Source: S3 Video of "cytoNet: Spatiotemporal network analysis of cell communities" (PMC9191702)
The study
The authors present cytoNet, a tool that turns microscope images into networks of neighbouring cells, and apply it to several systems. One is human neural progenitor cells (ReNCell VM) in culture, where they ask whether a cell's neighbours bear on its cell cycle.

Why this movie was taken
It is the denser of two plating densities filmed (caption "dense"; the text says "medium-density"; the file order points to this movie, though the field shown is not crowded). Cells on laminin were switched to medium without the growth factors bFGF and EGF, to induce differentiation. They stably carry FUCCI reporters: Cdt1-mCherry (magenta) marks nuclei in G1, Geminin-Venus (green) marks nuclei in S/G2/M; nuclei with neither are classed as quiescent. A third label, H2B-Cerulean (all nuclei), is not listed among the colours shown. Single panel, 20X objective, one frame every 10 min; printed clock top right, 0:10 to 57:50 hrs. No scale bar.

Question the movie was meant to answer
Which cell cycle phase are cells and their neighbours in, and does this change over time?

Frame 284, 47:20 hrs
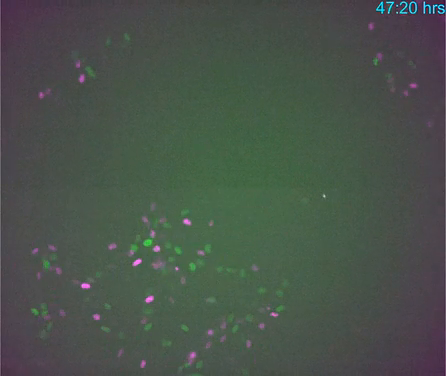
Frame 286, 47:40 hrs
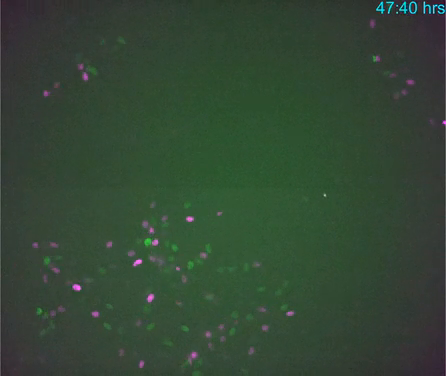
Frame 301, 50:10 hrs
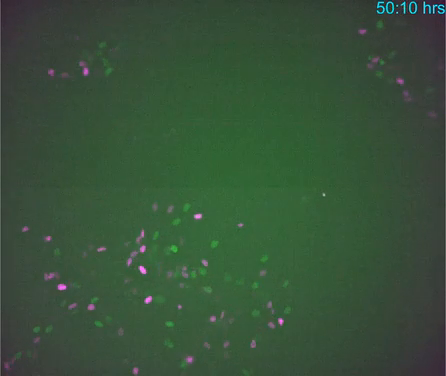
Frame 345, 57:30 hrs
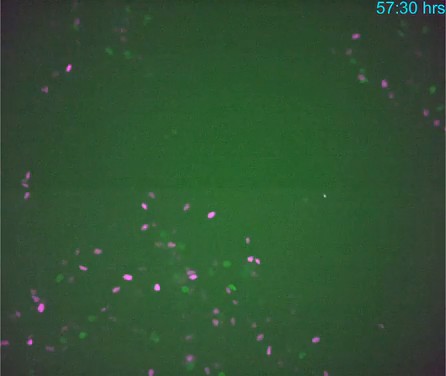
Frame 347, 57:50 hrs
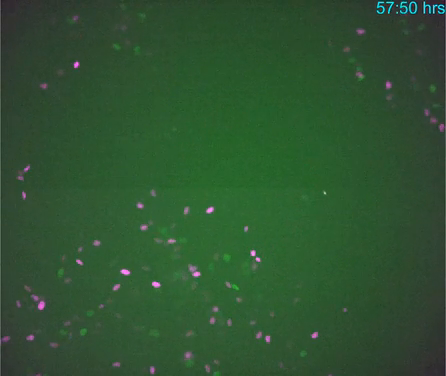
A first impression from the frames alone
Two Geminin cells show a tapered body or thin process filled with the reporter, perhaps process-bearing cells in mitosis. Seen: at 52:50 one Geminin signal near the tip is a teardrop drawn out to one side, and at 54:30 one on the right flank is a dim body with a thin straight extension several nuclear widths long. Almost every other Geminin signal is a nucleus-shaped oval. Known: Geminin reporters are nuclear until the envelope breaks down, and some human radial-glia-like progenitors keep a process through mitosis. Inference: envelope breakdown lets Geminin-Venus fill the cell and briefly reveal its shape. The earlier notes record a Geminin cell on the right flank going almost dark at 55:00, which may be the second cell and would fit, though I cannot prove identity from the sheets. Alternatives are a non-mitotic bipolar cell with leaked Geminin, a nucleus stretched by migration, or a dying cell. The notes do not describe these shapes.

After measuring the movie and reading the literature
Dividing neural progenitor briefly lights up its process
In one human neural progenitor cell about to divide, a marker normally confined to the nucleus filled the cell and a thin process for a single 10-minute frame, after which the cell rounded up and the marker disappeared as in division.

What could not be tested comes first. Raw H2B and lineage markers are not supplied, so envelope breakdown and cell type are inferred, and the flank cell's daughters could not be followed in crowded outlines.

The reader named two Geminin shapes. One of the two holds as a single cell with a process. On the right flank a Venus nucleus stays a plain disc until 54:20. At 54:30 it is a tapered body with a thin straight process about 14 pixels long, 6-12 times the background noise. Ten minutes later it is a larger, round disc with no process; then it shrinks, leaves two dim lobes and is gone by 55:10. A fixed speck rules out blur. In the overlay movie the nuclear outline lies inside the larger Venus outline, a phase-visible process lies under the Venus process, and the outline is flattened in the next frame.

The tip teardrop is two touching Geminin cells whose outlines merge for one frame. Both then lose Venus and the upper one splits in the outlines, so they were probably dividing, but overlap explains much of the shape.

A third cell, outside the reader's note, is the cleanest: Venus becomes a spindle around a smaller nuclear outline, then a disc around a plate-like outline, then two nuclear outlines appear.

Does it generalise? Rounding does: 21 of 52 Geminin-loss events show a larger round disc just before loss, against 2 and 1 of 52 in earlier windows. Process-filling does not clearly do so. A longer, dimmer shape occurs in 9 of 52 against 1 and 2, but the excess vanishes at a stricter threshold, only 3 of the 9 are followed by measured rounding, at least one is a tracking error, and only the flank cell has a distinct thin process. The pooled median shows no lengthening. A fainter cell streaked and vanished without rounding. The one clear sparse-culture mitosis showed no process.

The best explanation is ordinary open mitosis in a process-bearing cell: Geminin spreads before rounding is complete, the process is withdrawn, and Geminin is destroyed. Keeping a process through division, as radial glia do, is not supported.

The source paper uses these movies only to classify cells and neighbours; Fig 2, S3 Fig and the text do not comment on these shapes. The nearest paper opened shows human neuroepithelial cells withdrawing the process before dividing; Fucci schemes already mark envelope breakdown. What remains new is one cell in this line, seen through this reporter.

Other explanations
(1) Two overlapping cells: correct for the outline at the tip at 317; whether one is also filled is unresolved. Flank cell ~3%: no second Venus cell before or after, and the process is much thinner than a nucleus. (2) Nucleus stretched by migration ~2%: the S4 nuclear outline stays compact inside the Venus shape. (3) Dying cell ~4%: a larger disc then two lobes favours division, but daughters were not followed for this cell. A fainter cell near (280,297) becomes a streak at 327 and vanishes with no rounded frame; unresolved and counted against a universal sequence. (4) Non-mitotic Geminin leak <3%: one frame only, just before loss. (5) Blur or display artefact <1%. (6) Radial-glia-like division keeping its process ~5%: the process disappears at 328, though a thread below resolution cannot be excluded, and no lineage marker is available.

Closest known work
Nearest: PMC5290330 (opened): all 40/40 human neuroepithelial cells withdraw the basal process on rounding, cytokinesis a mean 37 min after withdrawal starts, whereas radial glia keep it. Same: withdrawal then division within about half an hour. Differs: tissue slices with GFP fill, not a FUCCI reporter in a dish. 
PMC10958192 (opened): Fucci scheme marks nuclear envelope breakdown and re-formation; HeLa, no processes. 
PMC7467727 (opened): dissociated human outer radial glia keep one long fibre and jump before dividing; no FUCCI. 
PMC7619237 (opened): elongated cells may keep interphase shape in mitosis while others round; mouse neural progenitors under ROCK inhibition included. 
PMC13079876 (opened): FUCCI signal very low just before and after mitosis; segmentation issue. 
PMC4926759 (opened): Fucci astrocytes under arsenic, not the same. 
PMC7521479 (abstract only): cells divide along the interphase axis despite rounding. 
Left as new: only that Geminin-Venus outlined a process at mitotic entry in a ReNcell VM cell (n=1); not found in searches in checks.

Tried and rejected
Pooled median shape aligned to loss shows no lengthening (major axis 0.96-1.02 of baseline at -1 to -4). This went against a general claim. 
The 9/52 flag was inspected event by event: 3/9 followed by measured rounding, at least 1 false (238), several crowded, and the clean third cell (event 321) was missed by it. The flag is therefore neither specific nor sensitive, and is not a frequency. 
Several of the 97 S3 and 18 S1 automatic loss events are link failures. 
Motion blur tested because two streaks occur in frame 327; rejected. 
Following the flank cell's daughters in S4 failed: outlines crowd at 330-331. 
The conspicuous phase process at 328-329 belongs to a neighbouring blue-outlined nucleus.

